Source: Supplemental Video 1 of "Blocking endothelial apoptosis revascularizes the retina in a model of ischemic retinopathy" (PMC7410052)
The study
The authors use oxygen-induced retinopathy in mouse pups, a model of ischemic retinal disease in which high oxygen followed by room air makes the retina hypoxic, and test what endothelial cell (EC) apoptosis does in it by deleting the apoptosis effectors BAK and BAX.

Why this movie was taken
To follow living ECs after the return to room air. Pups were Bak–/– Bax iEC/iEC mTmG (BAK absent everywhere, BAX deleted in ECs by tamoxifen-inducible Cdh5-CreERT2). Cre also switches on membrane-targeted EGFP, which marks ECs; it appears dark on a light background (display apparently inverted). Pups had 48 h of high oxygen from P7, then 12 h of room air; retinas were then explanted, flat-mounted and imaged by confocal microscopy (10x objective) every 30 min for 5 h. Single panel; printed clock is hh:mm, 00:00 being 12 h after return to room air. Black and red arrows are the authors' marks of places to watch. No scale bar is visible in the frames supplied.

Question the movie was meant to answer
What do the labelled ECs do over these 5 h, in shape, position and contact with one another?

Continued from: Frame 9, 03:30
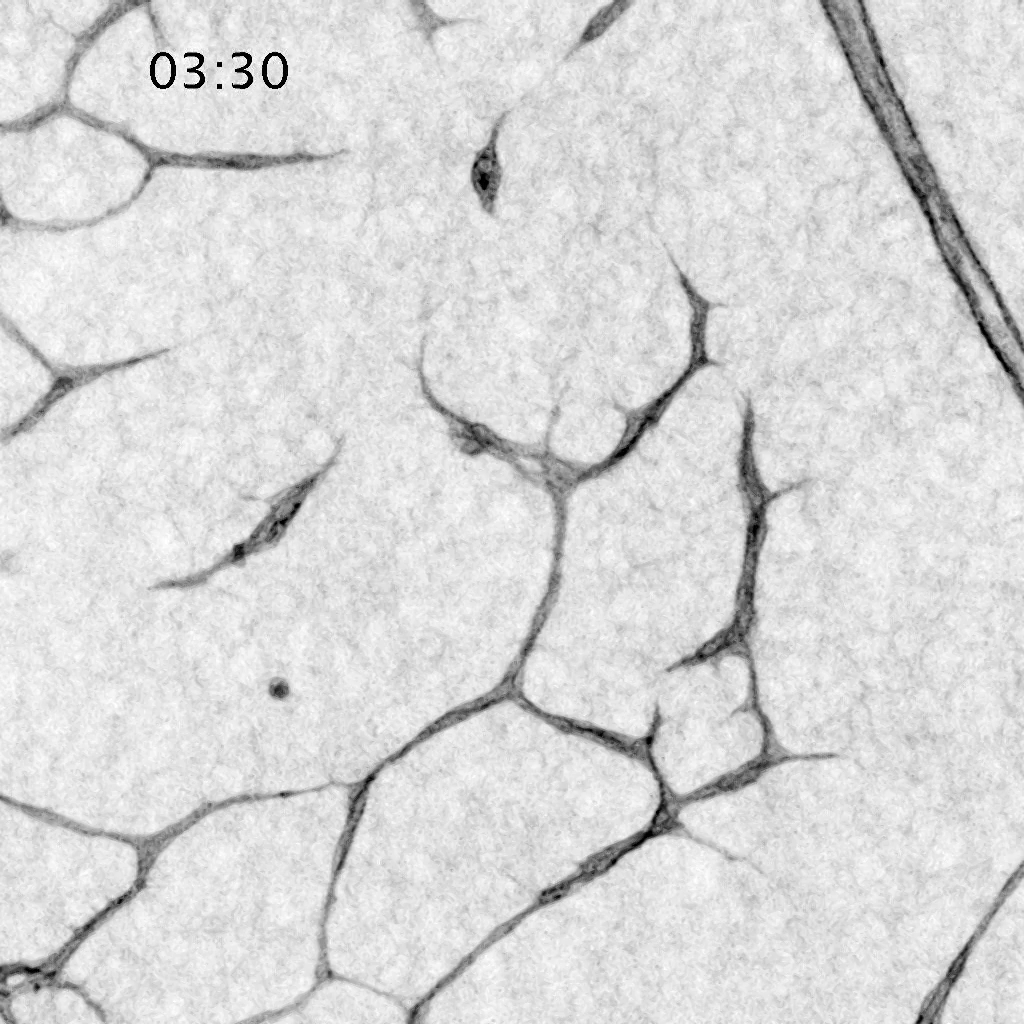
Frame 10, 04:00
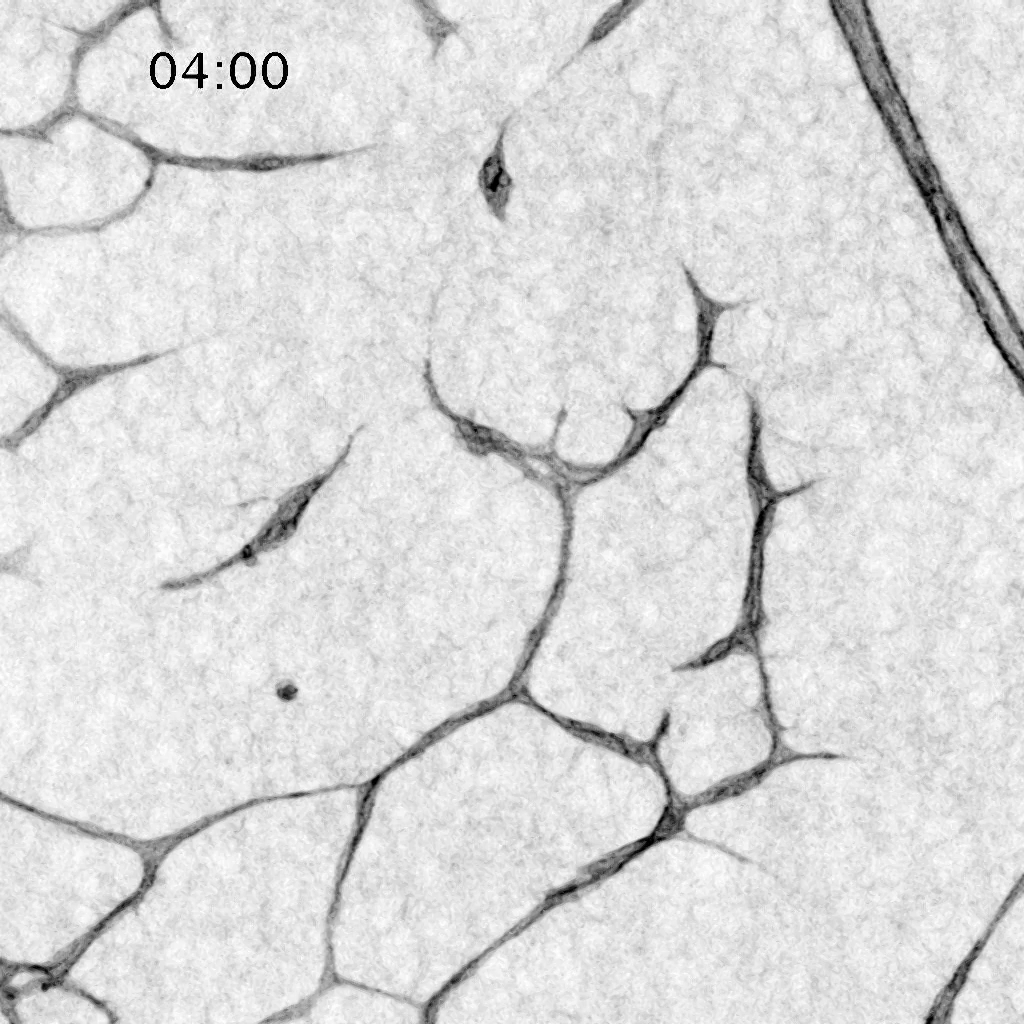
The ECs are preparing two separate contacts through fine filopodia. A short process from the curved sprout's bend now points at the red-arrow sprout's tip, and a faint thread continues across the gap between them. On the other side, the stranded spindle has extended its upper process toward the curved sprout's opposite arm, from which a very faint process reaches back. Filopodial touch is a step that can precede anastomosis, but neither gap holds a thick bridge and junctions cannot be judged from membrane EGFP. The free branch facing the compact EC fragment has again lengthened a fine process toward it, much as at 01:30, but the thread fades before the fragment, so contact there is doubtful.

The ECs are also moving cell body into established processes. In the far network, a sprout has lengthened while its thickened region, probably an EC body, has moved toward the tip, which fits migration as well as protrusion. The lower bridge is thicker all the way to the central junction, supporting reinforcement.

At the parted bridge, the junction's spike has thickened but the gap has not narrowed further, and the nearby stalk has largely lost its side filopodium, so repair remains incomplete. The curved sprout's long tip has shortened into a broader, forked end.

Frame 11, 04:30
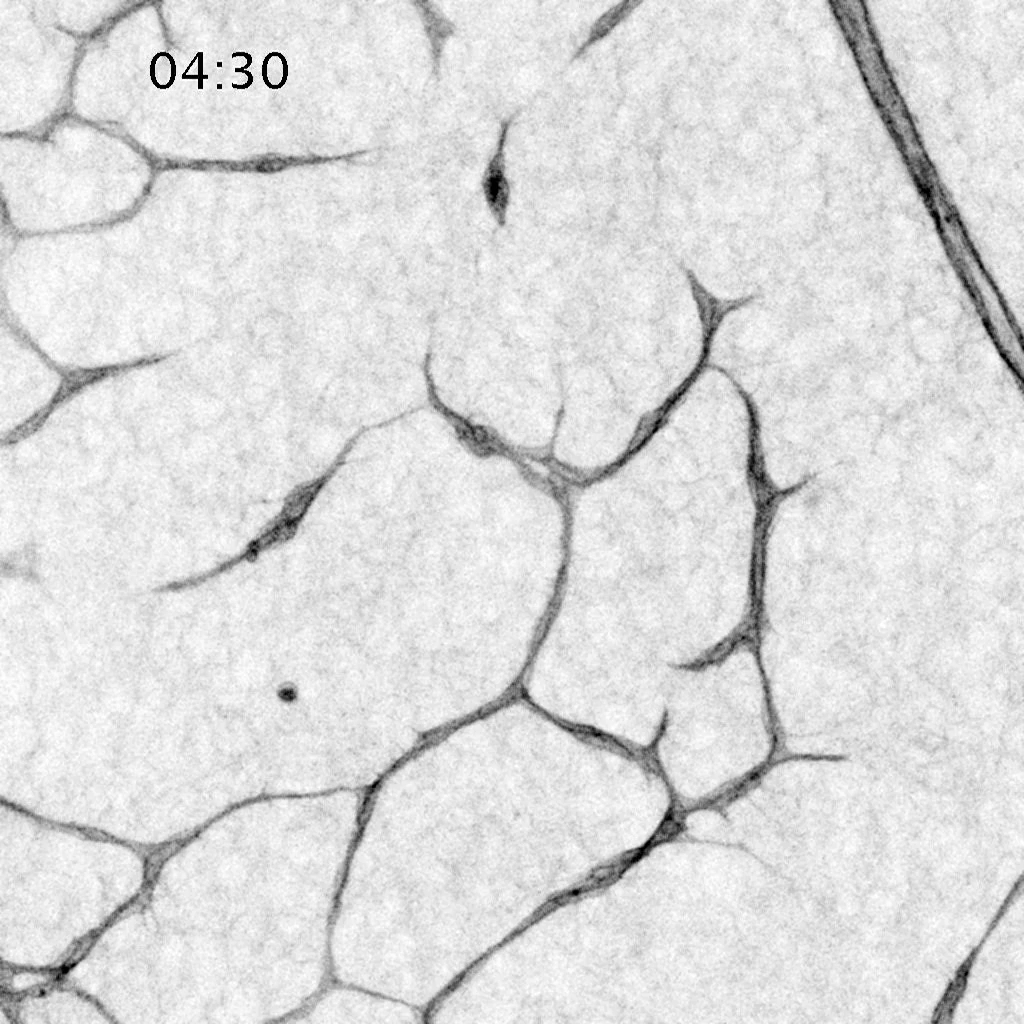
The ECs have made the clearest new contacts of the movie, and one involves the stranded spindle. A fine thread now runs from the end of its upper process to the curved sprout's opposite arm, giving this isolated EC or small EC group an apparent link to the network. The thread begins where the spindle's tapered process ended at 04:00 and meets the arm where a faint process had arisen, so either or both sides may have built it. At the same time, the red-arrow sprout's tip and the process from the curved sprout's bend have become one continuous, arching strand, closing a gap that lacked a stable bridge at 03:00. The curved sprout has also withdrawn the lateral protrusion on its shaft. Tip-to-side contacts like these can precede anastomosis; in zebrafish brain capillaries, contact between neighbouring sprouts leads to VE-cadherin-dependent fusion and lumen formation (PMC6242933), but neither junctions nor a lumen can be judged here.

Contact is selective and reversible. The fine process from the free branch toward the compact fragment has shortened and its thread is gone, and the parted bridge remains open despite its facing tips. Survival plus motility thus appears to let stranded ECs reconnect, though without a control this movie cannot attribute that to BAK/BAX loss.

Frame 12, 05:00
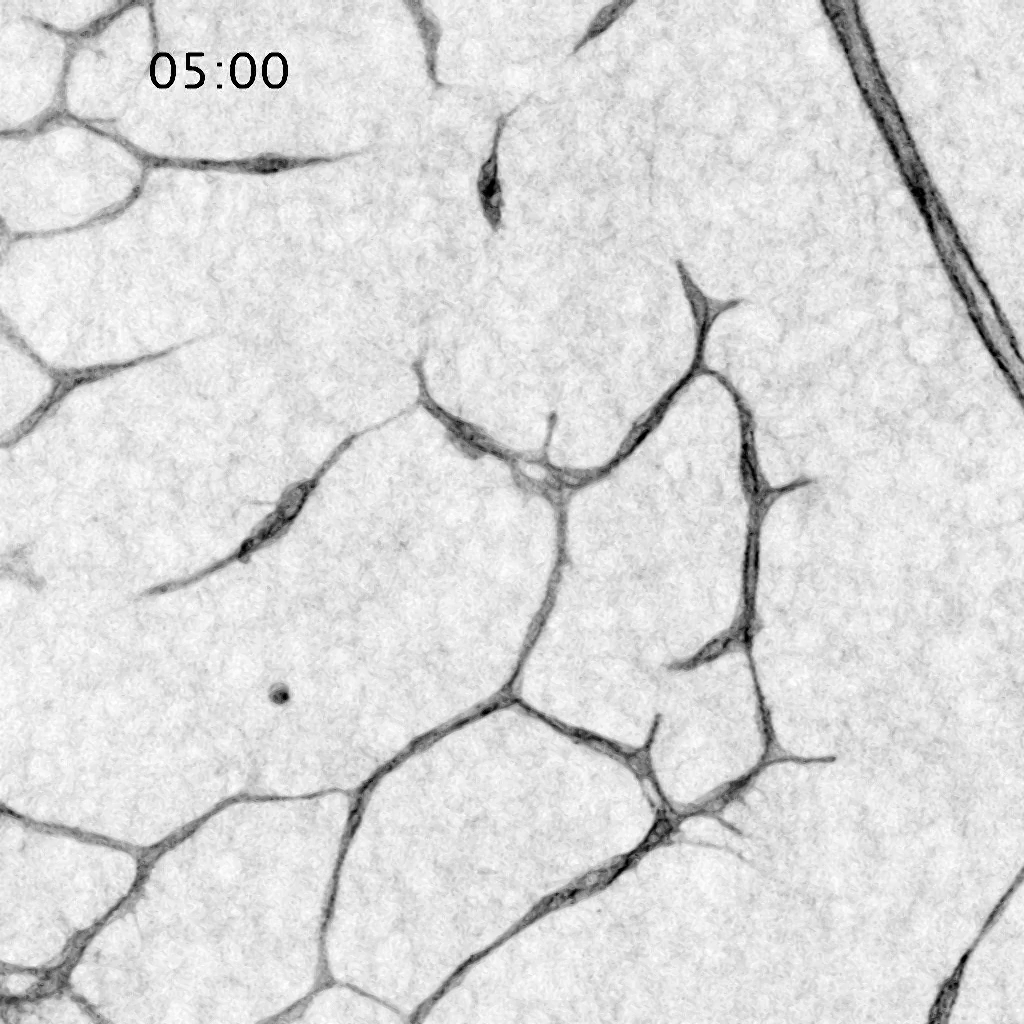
The ECs are now reinforcing a new contact. The red-arrow sprout's tip, which met the curved sprout's bend as a fine strand at 04:30, now joins it through a thicker, more continuous arch, largely closing a loop. This fits EC membrane, and perhaps cell body, moving into an established bridge. The stranded spindle's thread also persists, straighter but still slender, so its link is less secure.

Filopodia away from these contacts remain dynamic: the long one on the upper junction has shortened to a stub, while one free sprout near the far network has lengthened its leading process. The segment beside the parted bridge now shows two strands around a slit, perhaps a nascent lumen or just parallel EC processes. The parted bridge stays open and the compact fragment isolated.

Over 5 h, surviving ECs thus polarized, probed and formed apparent reconnections, though neither perfusion nor dependence on BAK/BAX loss is tested here.

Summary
Retinal ECs normally form a continuous network supported by VEGF. In this model, high oxygen is known to lower VEGF and cause capillary regression, and hypoxia in room air raises it again. Here, ECs lacking BAK and BAX begin as a sparse network with free ends and isolated fragments (00:00). They are alive and motile, and they first probe: a thin bridge parts by 00:30, filopodia come and go, and from 01:30 some existing links thicken while another pinches to a near-break, which is filled in again by 03:30. By 02:30, sprouts lengthen at several separate ends, and isolated ECs become increasingly bipolar from then to 04:00. EC bodies also appear to move along established processes, as in the far sprout by 04:00. Fine processes prefigure two contacts at 04:00. At 04:30 the red-arrow sprout is joined to the curved sprout's bend, and a thread links the stranded spindle to the opposite arm. By 05:00 the first contact is thicker, while the second remains a thread. No labelled fragment visibly breaks up. VEGF guidance is a plausible driver, but it is not measured here.

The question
The ECs elongate, extend and withdraw filopodia, and make selective apparent contacts. The stranded spindle lengthens by about half by 04:00, mostly in place, and then gains a link (compare 00:00 and 04:00 with 05:00). The compact fragment also becomes about 1.7 times as long but stays unattached. The red-arrow sprout closes its gap and reinforces the contact (04:00 to 05:00). Contact is not inevitable: a thread from the bend toward the red-arrow tip at 02:30 is lost before a later one holds, the free branch's reach toward the compact fragment at 04:00 is withdrawn, and the parted bridge narrows but stays open.

The movie answers clearly for shape and apparent contact, but only partly for position, because tissue drift obscures small movements. It does not show junctions, lumens or perfusion. Without a BAK/BAX-sufficient control, it cannot show that apoptosis loss enabled reconnection.

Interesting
1. The red-arrow tip joins the curved sprout's bend, where fine processes were already present at 02:30 and 04:00, rather than its leading tip. The spindle likewise joins the flank of the opposite arm, where a faint process stood at 04:00. Filopodia-bearing flanks may be receptive docking sites. The contacts are fairly certain, the mechanism speculative. Faster imaging with VE-cadherin and macrophage labels would test whether junctions or bridging macrophages precede them.

2. The broad EC sheet at the curved sprout's base develops small openings, first hinted at 01:00 and clear by 02:00, and strands surround them at 05:00. The sheet may be splitting into strands or forming lumen-like spaces. I am moderately sure of the openings, not of their nature. High-resolution z-stacks with ICAM2 and ZO-1 staining could distinguish these.

3. The wide vessel's outer width shrinks progressively, by about a quarter along most of its visible length over 5 h, and its pale interior is pinched in the middle by 04:00 to 05:00. Loss of blood pressure in the explant may let its lumen collapse, or its wall may contract; a focus shift is an alternative. I am fairly sure of the narrowing, much less of its cause. Cross-sectional imaging with and without perfusion pressure would test this.

